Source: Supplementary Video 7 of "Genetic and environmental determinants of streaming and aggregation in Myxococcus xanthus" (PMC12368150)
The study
The authors film starving swarms of the soil bacterium Myxococcus xanthus, in wild type and in two motility mutants, to examine how cells move, align and gather, and whether streams (dense regions of aligned cells moving in parallel) are related to the formation of aggregates.

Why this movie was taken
It shows strain DK1218 (cglB2 mutant, A-S+), which is defective in adventurous (A) motility but keeps social (S) motility, spotted at low density (2.0 x 10^9 cells/mL) on TPM starvation agar. White on black is tdTomato fluorescence. In the stream experiments, labelled cells of the same strain are mixed 1:20 into unlabelled ones, so most cells present are not visible. The spotted suspension may contain some cell clumps from the start. Single panel, a 400 by 400 pixel crop; one frame per minute; the printed clock runs from 809 to 1218 min of a recording begun about 5 min after spotting. Scale bar 50 µm.

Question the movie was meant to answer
Without A-motility, how do starving cells move and arrange themselves in this period, and do streams or aggregates appear?

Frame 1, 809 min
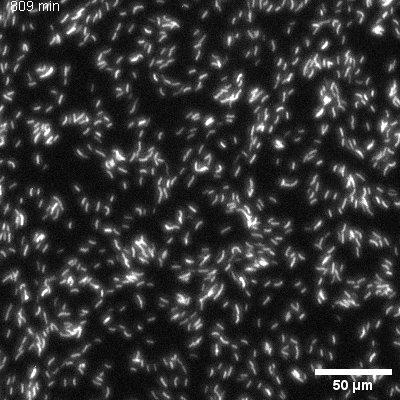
Myxococcus xanthus is a rod-shaped predatory soil bacterium that, when starved, normally gathers into multicellular fruiting bodies where some cells become spores. Its cells glide by two systems. In A-motility, Agl-Glt motor complexes grip the substrate through the surface adhesin CglB and can drive even isolated cells. In S-motility, type IV pili extend from the leading pole, bind exopolysaccharide on neighbours or the surface, and retract to pull the cell forward. Periodic polarity switching reverses direction. DK1218 lacks functional CglB, so these cells must rely on pili, which work best within groups; the movie asks whether that suffices for streaming or aggregation at low density.

After about 13.5 h on starvation agar, the population is patchy but has built neither. The tdTomato-labelled rods, about 5–6 µm long, lie singly or in small side-by-side rafts and short curved files. Neighbours often share an orientation, but alignment fades within roughly 10–20 µm, so no stream crosses the field. Small bright knots are probably overlapping or stacked cells, perhaps remnants of clumps in the spotted suspension, and are far smaller than a mature fruiting body. Because most cells are unlabelled, the dark gaps need not be empty. One frame cannot show which cells are moving.

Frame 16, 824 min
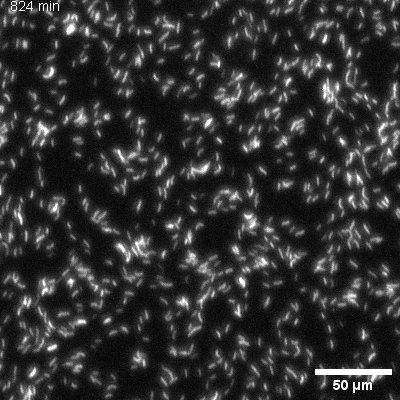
The S-motile cells are moving, but slowly, and their movement reshuffles neighbourhoods instead of carrying cells into a common flow. Rods distinct enough to follow end these 15 min only about 1 µm from where they began, and of the dozen that travel more than 3 µm, about half turn back along their own axis. Beside the long curved group on the right, rods that lay in a slanted band at 809 min have separated into short side-by-side rows, while nearby a handful of scattered rods have drawn together into a compact parallel raft that lasts to 824 min. Other groups, including a small bent pair in a sparse area, have barely left their places. The coarse pattern of crowded patches and sparse gaps persists.

This fits pili that pull cells over short distances toward neighbours, many of them unlabelled, with back-and-forth movement cancelling much of the progress; whether each turn is a polarity reversal or a tug from a neighbour is not shown. Knots look broader at 824 min partly because focus is softer, so I do not read this as aggregation. No stream has appeared.

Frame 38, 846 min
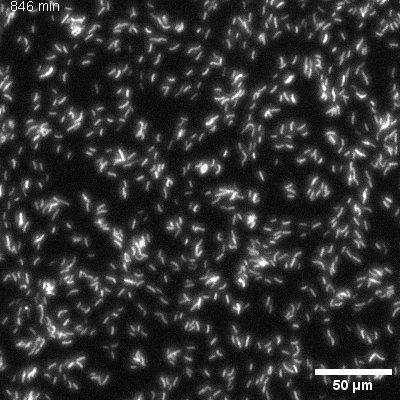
The mutant cells keep moving only short distances, whether their labelled neighbours are near or far. In the sparse area right of centre, a lone labelled rod turns and bends but stays within a few micrometres of its place for 22 min, and a tiny cluster nearby reshapes almost on the spot. It would be tempting to blame isolation, since S-motile cells are known to need neighbours' exopolysaccharide and not to travel alone (PMC4928896). Yet the rods that can be followed in labelled-poor areas do not move less than those in crowded ones, so spacing between labelled cells says little about true isolation; unlabelled neighbours may hold or pull any of them.

Beside the lone rod, a loose ring of rods opens into a scattered, elongated group by about 835 min, then regathers into a compact parallel raft by 842 min. Lower down, cells line up by 835 min into a slanted file roughly 35 µm long that has broken up by 839 min. S-motility can thus align cells briefly, but the alignment does not persist as a stream. Left of the lone rod, a short arc tightens into a compact knot, probably a few cells packing or stacking. The other knots show no shared growth, so aggregation is not evident.

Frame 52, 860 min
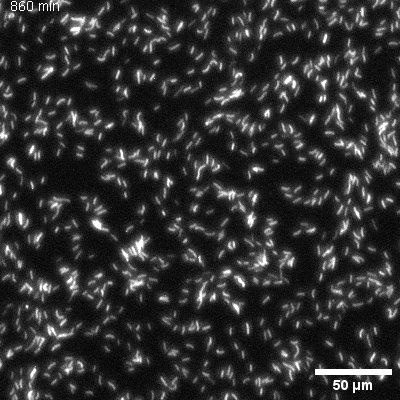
The S-motile cells remake their groups by fusing and unpacking them, with no net growth in any one place. In the sparse area right of centre, the compact raft flattens by 855 min into a row of side-by-side rods, while the tiny cluster beside it stretches toward that row; by 860 min they form one shallow arc about 30 µm long. Pili pulling on neighbours or shared exopolysaccharide could close such a gap, perhaps through unlabelled cells between them.

The formerly lone rod gains labelled companions: two rods lie side by side by 851 min and about three by 853 min, before the group changes shape again. They probably came from the loose file just above. Nearby, the knot that had tightened by 846 min opens by 851 min into elongated, adjoining rods, so it was transient packing, not an aggregate seed. Other bright clusters persist without clear enlargement, and alignment remains confined to small groups, so neither streams nor aggregates have appeared.

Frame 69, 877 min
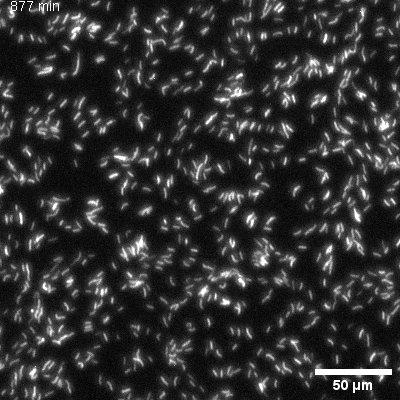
The S-motile cells keep making alignments that do not last. The shallow arc in the sparse area, joined at 860 min, has broken up by 866 min, leaving scattered rods and one compact little group. Just below it, the few rods stretch into a loose file about 20–25 µm long, reaching toward the crowded band beside them.

Other cells line up abreast: above the sparse area, a short row lengthens to about 30 µm, its labelled rods lying across the row a few micrometres apart. Cells are only about 0.5 µm wide, so unlabelled neighbours probably fill those gaps. Because rods glide along their long axes, such a row need not be a stream; pili and shared exopolysaccharide may hold flanks together while neighbours reverse independently.

A tight knot left of the sparse area stays put for all 17 min, while another, farther left, unpacks into separate rods. Packing therefore varies in stability, but no group steadily recruits cells into an aggregate.

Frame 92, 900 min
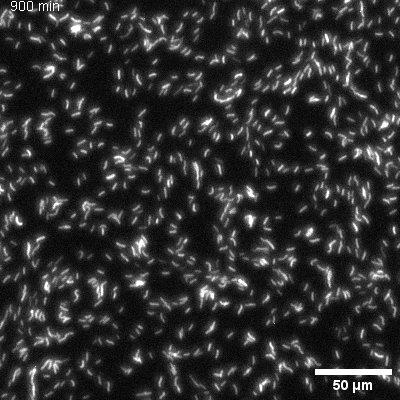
The S-motile cells turn files into rafts and back again without recruiting a larger crowd. Beside the crowded band on the right, the loose file shortens, and by 889 min its rods lie abreast; by 900 min they form a compact knot. Pili pulling on shared exopolysaccharide could draw neighbours flank to flank this way. The larger knot lower left of it does the reverse, opening into slanted, separate rods by about 889 min, so packing and unpacking occur together nearby.

Above the sparse area, the 30 µm row of abreast rods has loosened. Just below its former place, rods join between 896 and 900 min into a thin, end-to-end file about 30 µm long. Cells may be pulling on those ahead, perhaps via unlabelled ones, but a file appearing this late and this narrow is not a stream.

The tight knot left of the sparse area still stays put without clear growth, so it shows stable cohesion rather than aggregation.

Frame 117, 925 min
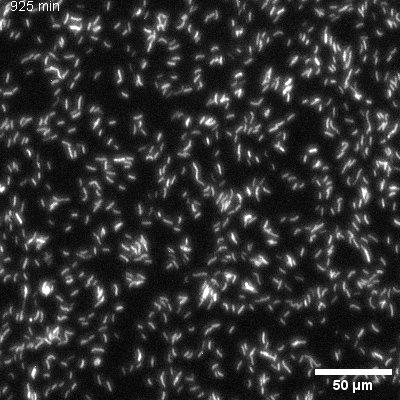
The S-motile cells keep undoing their own alignments. The thin end-to-end file above the sparse area is already loose by 904 min, and its rods bend into a short arc by 908 min and then scatter, so it lasted only minutes. The small knot beside the crowded band opens just as fast, into slanted rods by 904–908 min, which argues for reversible adhesion rather than a committed aggregate. Near the lower left edge, a thicker file about 20 µm long holds until about 917 min but is in pieces by 925 min, so even a sturdier alignment does not grow into a stream.

Above that file, rods draw together by 917 min into a compact, rounded knot, roughly 8–9 µm across, which persists to 925 min. The cells there are probably stacked. It is the best candidate for early aggregation so far, but earlier knots opened again, and the older tight knot left of the sparse area remains in place without clear growth.

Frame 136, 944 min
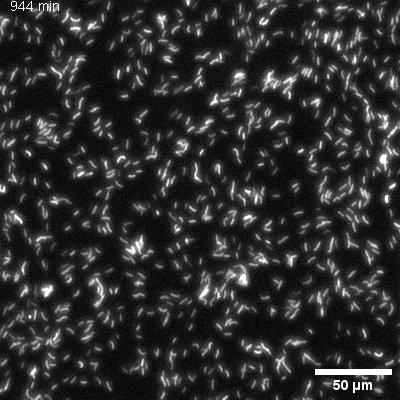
The S-motile cells keep exchanging partners, but some clusters now outlast the files around them. Left of the sparse area, a thin, curved file lengthens to roughly 30 µm by 928–931 min, bending toward a crowded patch. By 938 min only a short segment remains and the patch has thinned, with rods nearby gathering into an abreast row that tightens by 944 min. The file therefore fails to become a lasting stream.

Lower down, two groups are briefly linked by slanted rods at 935–938 min, and by 944 min one has packed into a bright knot capped by an arch. Pili pulling through shared exopolysaccharide could draw such groups together. Another knot forms near the right edge by about 935 min and remains.

The rounded knot near the lower left, present since 917 min, also persists but does not enlarge. Cohesion is thus holding some packed groups together, without sustained recruitment that would show aggregation.

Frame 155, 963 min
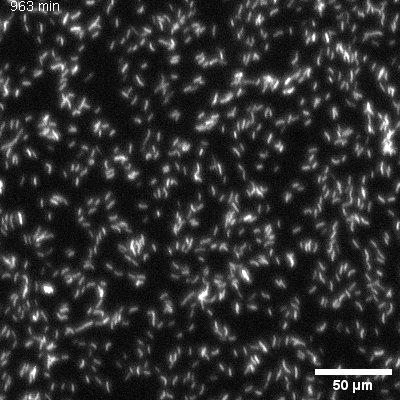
The S-motile cells switch quickly between packing and filing, while a few groups hold on to their place. Left of centre in the lower field, a thick curved file contracts into a knot by 947 min and opens into slanted rods by 950 min. Just below, rods stand abreast in a short row at 960 min, and by 963 min a thin file nearly 30 µm long lies there, with abreast rods at one end. Reorganisation this fast probably reflects short pilus pulls and slides among neighbours, many unlabelled; earlier files suggest this one will not last.

The arch-capped knot loosens into a boxy ring by 950 min, then repacks into a smaller bright clump by 960 min. Near the right edge, the knot that had formed by 935 min opens into a bent file by 949–957 min, and by 963 min cells are packed instead some 10–15 µm farther up that edge. The rounded knot near the lower left has now lasted 46 min without enlarging. Local cohesion, probably through shared exopolysaccharide, can therefore outlast alignment without recruiting an aggregate. Softer focus at 963 min makes rods look thicker, so I read no added crowding.

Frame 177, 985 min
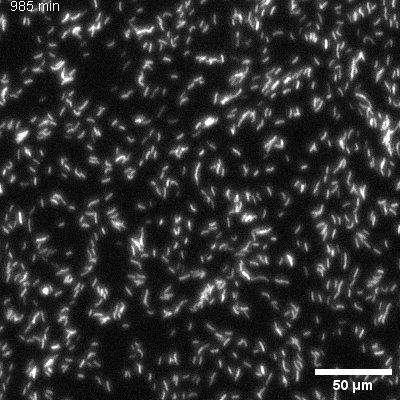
The S-motile cells briefly link separate groups over a longer distance than before, but the link does not hold. Above the centre, rods and small rafts join by 967–970 min into a narrow, slightly bent chain roughly 100 µm long. By 978 min it has broken: its middle part has packed into a bright knot, still present at 985 min, while its upper end has spread into a band of slanted, parallel rods about 30 µm long. Pili probably bridged neighbouring groups, many of whose cells are unlabelled, then pulled them into separate local clusters.

Near the right edge, a slanted file about 40 µm long is clear from 974 to 985 min, running into the bright knot there. It is the most stream-like arrangement now, though still narrow, and parallel travel along it is not shown.

The 30 µm file seen at 963 min was gone by 967 min. The rounded knot near the lower left has lasted 68 min without enlarging, so aggregation remains unsupported.

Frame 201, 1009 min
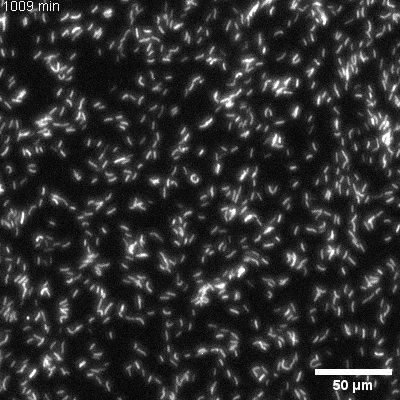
The most promising structures come apart in this interval, so the S-motile cells still show no commitment to either streams or aggregates. The slanted file near the right edge holds until about 997 min, then loses its upper part by 1001 min. The bright knot it ran into, packed at that edge since about 963 min, stays put. Just left of it, a small knot unpacks after 997 min, and by 1005 min its rods form part of a thin file about 40 µm long, which is broken by 1009 min. The knot left by the earlier long chain also opens, and a narrow file of roughly 60 µm forms there by 997 min but is largely gone by 1001 min. Packed cells thus remain able to move, probably because pilus and exopolysaccharide contacts are reversible.

Cells in the slanted band pack into a shorter abreast row by 997–1001 min, which lasts. The rounded knot near the lower left has opened into a few angled rods by 1009 min, arguing against its being an early aggregate.

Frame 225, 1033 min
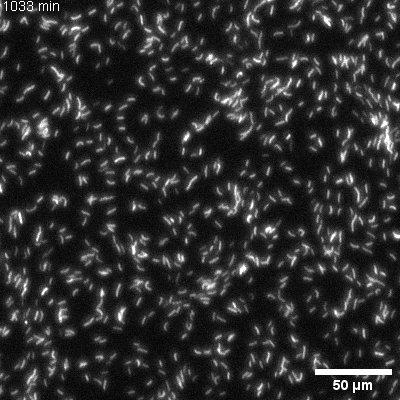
The S-motile cells now hold one crowded alignment longer than most, but still do not turn it into a stream. Just below centre, separate packed groups join by 1013–1017 min into a slanted band about 35 µm long, its rods roughly parallel by 1025 min. By 1033 min the lower part has loosened into mixed orientations. At the band's upper end sits a bright, curved body only about one rod long, which has kept nearly the same place since 809 min; it is probably a single very bright cell or a tightly joined pair rather than a cluster. Beside it, rods form a shallow row that lasts from about 1017 min, although a thin file that linked it to the next group breaks within minutes. Pili and exopolysaccharide are probably holding crowds together better than they hold direction.

At upper left, another slanted band splits by 1025 min into two compact groups, one still tightly packed at 1033 min. The long-lived knot near the right edge has stretched into a steep group roughly 30 µm long, so its cells are rearranging, not simply accumulating. No aggregate is evident.

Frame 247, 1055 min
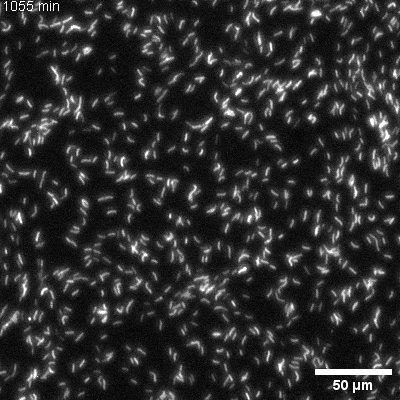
The S-motile cells loosen more packed groups than they build, so local cohesion still does not accumulate into an aggregate. The steep group near the right edge keeps its dense core until about 1044 min, then opens; by 1055 min an upper clump lies above separate, slanted rods. Just left of it, rods stretch into a thin file of about 25 µm by 1037 min, regroup, line up again by 1051 min and break by 1055 min. Repeated alignment at nearly one place suggests neighbours, many unlabelled, shuttle back and forth there, though individual reversals are not resolved within it.

In the crowd above centre, a curved group unpacks, and by 1044–1048 min rods trail into the adjoining gap before mostly dispersing. At upper left, the tight knot becomes a slanted band about 20 µm long.

The crowd below centre and the bright, rod-sized body beside it stay in place. A clump near the upper edge, already tightly packed as the interval opens, stays compact. Neither shows sustained recruitment, and no stream forms.

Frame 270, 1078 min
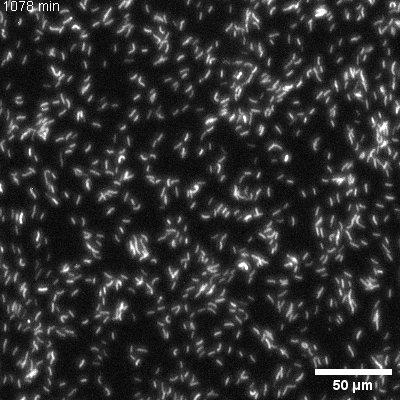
The S-motile cells keep small groups in place while continually rebuilding them, so cohesion again outlasts any shared direction. In the sparse area right of centre, two adjoining rods bend into an arch by 1063 min that barely moves through 1078 min, probably held by unlabelled neighbours or exopolysaccharide. Below it, scattered rods gather into a cup-shaped group by 1078 min. To its right, rods converge into a short file by 1070 min and a knot with radiating rods by 1074 min, then spread again into a short row. A branched group just below these unpacks between 1063 and 1070 min.

Lower left of centre, angled rods pack into a compact parallel raft by 1074 min, which remains at 1078 min. The crowd below centre keeps a slanted alignment over roughly 30 µm, but does not lengthen into a stream.

The clump near the upper edge stays compact throughout and looks slightly broader at the end. It is now the best candidate for an early aggregate, though this gain is within the reshaping seen in earlier knots.

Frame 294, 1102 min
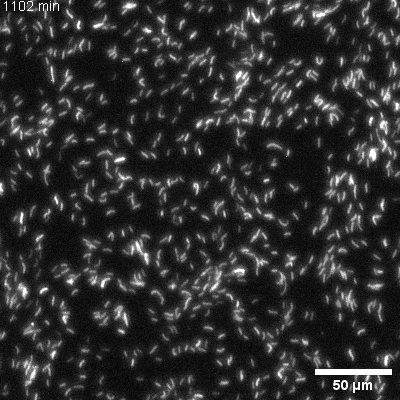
The S-motile cells again form a link between groups that breaks within minutes, while the crowd below centre draws slightly closer. Lower left of centre, rods join by 1090 min into a curved chain roughly 40 µm long. By 1094 min it has shortened into a thicker slanted group, and by 1102 min only separate clusters remain, probably because pili pull cells in toward local neighbours, many unlabelled.

The crowd below centre extends its slanted alignment toward the bright, rod-sized body beside it by 1090 min, over about 45 µm, then draws into a denser patch by 1102 min. The bright body itself keeps its place and does not grow, as it has since 809 min. This region favours one orientation, but shared travel is not shown, so I would not call it a stream.

The clump near the upper edge keeps a packed core, while other rods line up against it to make a band about 17 µm long by 1102 min; it is holding together but not clearly growing into an aggregate. The compact raft loosens into a bent file, and the cup-shaped group disperses, while the nearby arch persists.

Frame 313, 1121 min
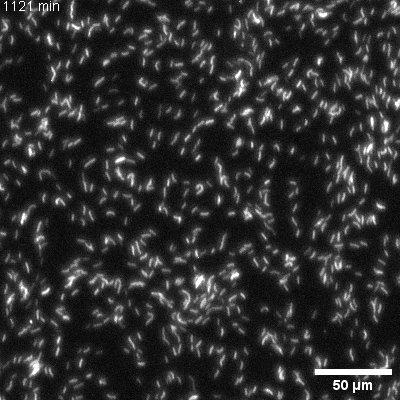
The S-motile cells now gather in one region, so aggregation becomes a real possibility, while they lose their common orientation there. Below centre, the slanted rods draw into a dense, nearly parallel patch by 1105–1108 min. By 1115 min a bright knot has packed at its upper edge, and by 1121 min the rods below point in many directions across a crowd roughly 45 µm wide. The rise is more than a reshuffling of the same rods: labelled signal in the central 30 µm climbs from about 1.4 to about 2 times the field average, and the total within 30 µm of the centre grows by roughly a fifth. Cells must therefore be entering faster than they leave, although individual arrivals are not traced. Pili and shared exopolysaccharide can probably hold this crowd together without making it travel together. The bright, rod-sized body beside it stays put.

Elsewhere, packing remains reversible. Left of the crowd, a file about 35 µm long forms by 1115 min and is breaking by 1121 min. In the band on the right, a loose ring packs by 1115 min, then becomes a slanted group about 25 µm long. The arch in the sparse area has come apart, while the upper-edge clump is more compact again. No stream appears.

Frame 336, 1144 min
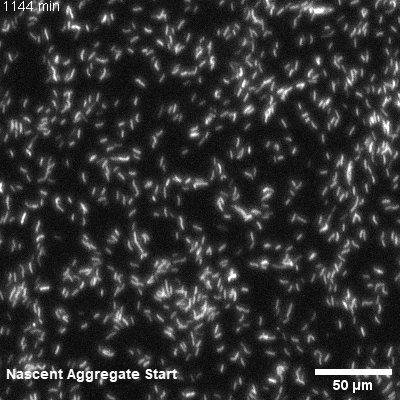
The S-motile cells keep entering the crowd below centre and rearrange inside it. The authors' label, on screen from 1129 min, dates the start of a nascent aggregate to about now. It does not point to a place, but this crowd is the likeliest site, because nowhere else has gained labelled cells to this extent. Its bright knot loosens into upright rods by 1129 min, the rods spread into a slanted column by 1133–1136 min, and by 1144 min they form a dense crowd roughly 50 µm wide with mixed, partly curving orientations. The core stays at just over twice the field's average labelled density while its outer zone fills, so the crowd is widening by gaining cells. Gain without shared direction suggests that pili and exopolysaccharide retain cells here without a stream delivering them.

To its left, rods join by 1133–1136 min into a bent chain about 40 µm long, which breaks by 1140 min. A slanted patch then lies against the crowd's upper left side, so some chain cells may have been drawn in, though individual arrivals are not traceable. The bright, rod-sized body beside the crowd stays put, while the upper-edge clump stretches again.

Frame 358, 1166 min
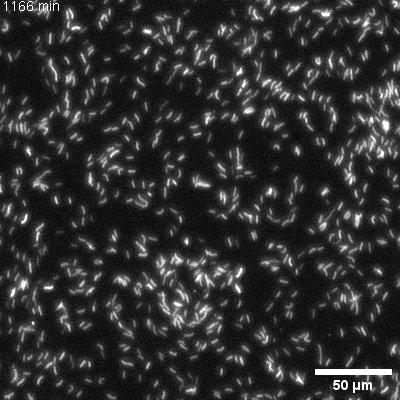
The S-motile cells keep the likely nascent aggregate crowded, and it gains a few more cells while its interior still turns over. Rods in the crowd below centre curl into a small ring at 1148 min, then by 1155 min line its lower left flank as a slanted file about 40 µm long. That file has broken by 1159 min, so it is not a delivering stream. By 1166 min, compact rafts crowd the upper side, and the whole patch spans roughly 55 µm, with mixed orientations. The outer zone of the crowd fills further while the gap above it thins, suggesting that pili draw nearby cells inward, though other cells could simply have moved away. The bright, rod-sized body at the crowd's upper right edge, in place since 809 min, stays compact; a few slanted rods now lie just below it.

Above the gap, a horizontal file contracts by 1151 min into a compact raft that lasts to 1166 min. Near the right edge, a second crowd thickens slightly around a bright knot. That area has been among the densest since the recording began and is cut off by the edge of view, so it is a weaker candidate for a newly formed aggregate.

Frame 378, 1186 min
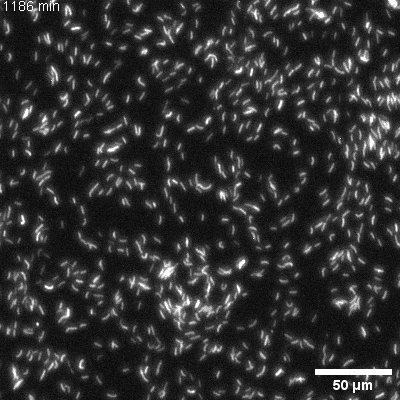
The S-motile cells hold the likely nascent aggregate in place and draw its core slightly tighter, although it no longer gains cells overall. On the upper left side of the crowd below centre, rods converge by 1173–1176 min into a tight raft about 10 µm across that lasts to 1186 min. The upper right raft instead unpacks, leaving a thin file about 20 µm long. Below, a bright cluster opens by 1183 min, and its rods join others in a curved lower rim. Labelled density in the core edges up from about 2.2 to 2.5 times the field average, but the total in the crowd levels off and the patch still spans about 55 µm. Pili and exopolysaccharide probably retain cells, many unlabelled, that keep shuffling and packing inside.

Two files point toward the crowd, one from the left at 1176–1183 min and one above the gap from 1179 min, about 30 µm long. The left one breaks by 1186 min and the other stops short, so neither shows delivery by a stream.

Near the right edge, the second crowd persists, its bright knot loosening into steep, roughly parallel rods.

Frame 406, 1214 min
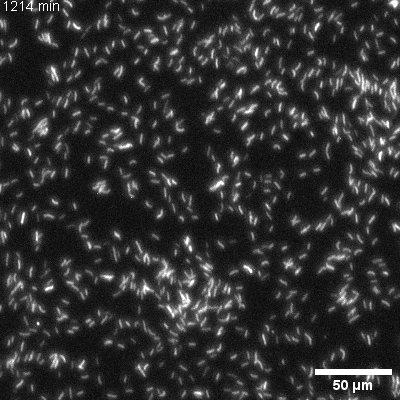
The S-motile cells keep the likely nascent aggregate below centre together to nearly the end of the recording, but do not consolidate it. Its tight upper-left raft has opened into slanted rods by 1191 min, and a file about 25–30 µm long on its upper side at 1200 min is gone by 1205 min. The crowd still spans roughly 55 µm, with mixed orientations and no clear densification, so pili and exopolysaccharide probably retain cells, many unlabelled, while they shuffle inside.

The second crowd, near the right edge, weakens as an aggregate candidate. Its rods pack abreast by 1195 min, then fan out by 1200 min as another knot forms just above. That knot gives way to a slanted file about 25 µm long by 1209 min, and by 1214 min an abreast row lies along the crowd's upper side.

Without CglB, these cells thus sustain local crowding, but alignment stays brief and no lasting stream is seen feeding it.

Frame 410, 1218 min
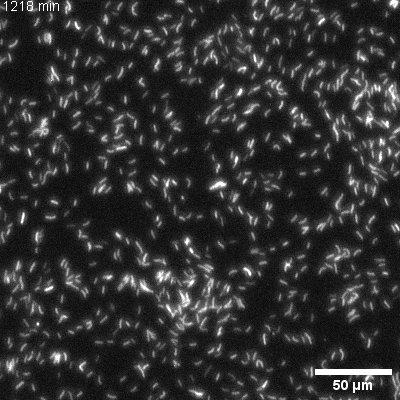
The S-motile cells end the recording still rearranging within crowds rather than committing to a stream or a dense aggregate. In the second crowd, near the right edge, the abreast row along the upper side breaks up within a minute or two. Rods on its left flank pack into a slanted file about 15 µm long by 1216–1217 min, and by 1218 min the group forms a loose ring around a gap in labelled cells, which unlabelled cells could occupy. Just left of this crowd, four sparsely spaced rods shift less than about 1 µm in four minutes. This is not special to sparse places: most rods that can be followed anywhere move about as little, so it does not by itself show that isolated cells are stalled.

The likely nascent aggregate below centre keeps its place, its roughly 55 µm span and its mixed orientations, with its core still about two and a half times the field's average labelled density; only its upper left side repacks slightly. Without CglB, pili and probably exopolysaccharide thus sustain local crowding and brief alignment here, and the modest crowd arose without a visible lasting stream feeding it.

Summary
Starving *Myxococcus xanthus* lacking CglB must move with type IV pili, which pull on exopolysaccharide and neighbouring cells. At 809 min the rods form a patchy layer of single cells, small rafts and short files. For the next 5 h they repeatedly join, pack and separate, but slowly: rods distinct enough to follow typically end only 1–2 µm away after 15 min, and over half of those that cover more than 3 µm turn back at least once. Links between groups reach about 100 µm (967–970 min) but break within minutes, and the steadier file near the right edge (974–997 min) also comes apart. Many packed knots open again: the one near the lower left lasts from 917 min to about 1009 min. From about 1105 min one crowd below centre truly gains cells. Its labelled density in the core rises from about 1.4 to over 2 times the field average by 1125 min and to about 2.5 by 1190 min, and the patch widens from roughly 45 µm at 1121 min to 50–55 µm by about 1150 min. The total in the crowd then levels off from about 1160 min, while its rods keep changing orientation. The authors' label, on screen from 1129 to 1158 min, dates a nascent aggregate to this time. Pili and exopolysaccharide probably hold cells together better than they keep them travelling in one direction.

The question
The movie answers much of this. Without A-motility, cells rearrange locally, and no lasting stream appears; the nearest candidates are the chain at 967–970 min and the file at 974–997 min. Local alignment over about 20 µm stays at one low level throughout, whereas the same measure rises in the authors' wild-type and A+S− films as streams form, so the absence is not a failure of detection. The authors' caption agrees that this strain forms no streams. A modest aggregate does begin (compare 1009, 1121 and 1218 min), probably at the crowd below centre, although the label gives no location. The labelled signal within 30 µm of its centre rises by about two thirds between 1054 and 1170 min, without a visible stream feeding it, so sustained streaming is not required for early crowding. It is late: the caption for the wild-type example at this cell density puts its nascent aggregate near 260 min, against about 1130 min here. The wild-type field, once streaming, also changes far more from one frame to the next. These are single examples filmed at different ages, most cells are unlabelled, individual arrivals are not traced, and recording stops before a dense aggregate or fruiting body could be confirmed.

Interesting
1. Labelled rods often stand abreast a few micrometres apart (860–877 min, about 1017–1033 min). Unlabelled cells probably fill the gaps, with matrix holding flanks together. Moderately sure of the pattern, unsure of the cause. Test: label all cells in a second colour, and compare pilus and exopolysaccharide mutants.

2. Some cells stay put for hours. A very bright body about one rod long, probably one cell or a joined pair, remains within about 15 µm from 809 to 1218 min, and the later crowd assembles beside it; rods with few labelled neighbours move no less than crowded ones. Local matrix, unlabelled neighbours or loss of pilus activity could hold such cells. Whether the bright body has anything to do with the crowd is a guess. Low to moderate confidence. Test: image exopolysaccharide with a fluorescent lectin from spotting onward, and follow every cell around such a body.

3. The crowd gains cells for about an hour while its interior loses direction, then stops gaining by about 1160 min. Cells may leave less often than they enter, perhaps through altered reversals or slower movement inside. Low confidence. Test: track sparsely labelled cells at seconds resolution, compare reversal and exit rates inside and outside, and repeat in *frz* mutants.

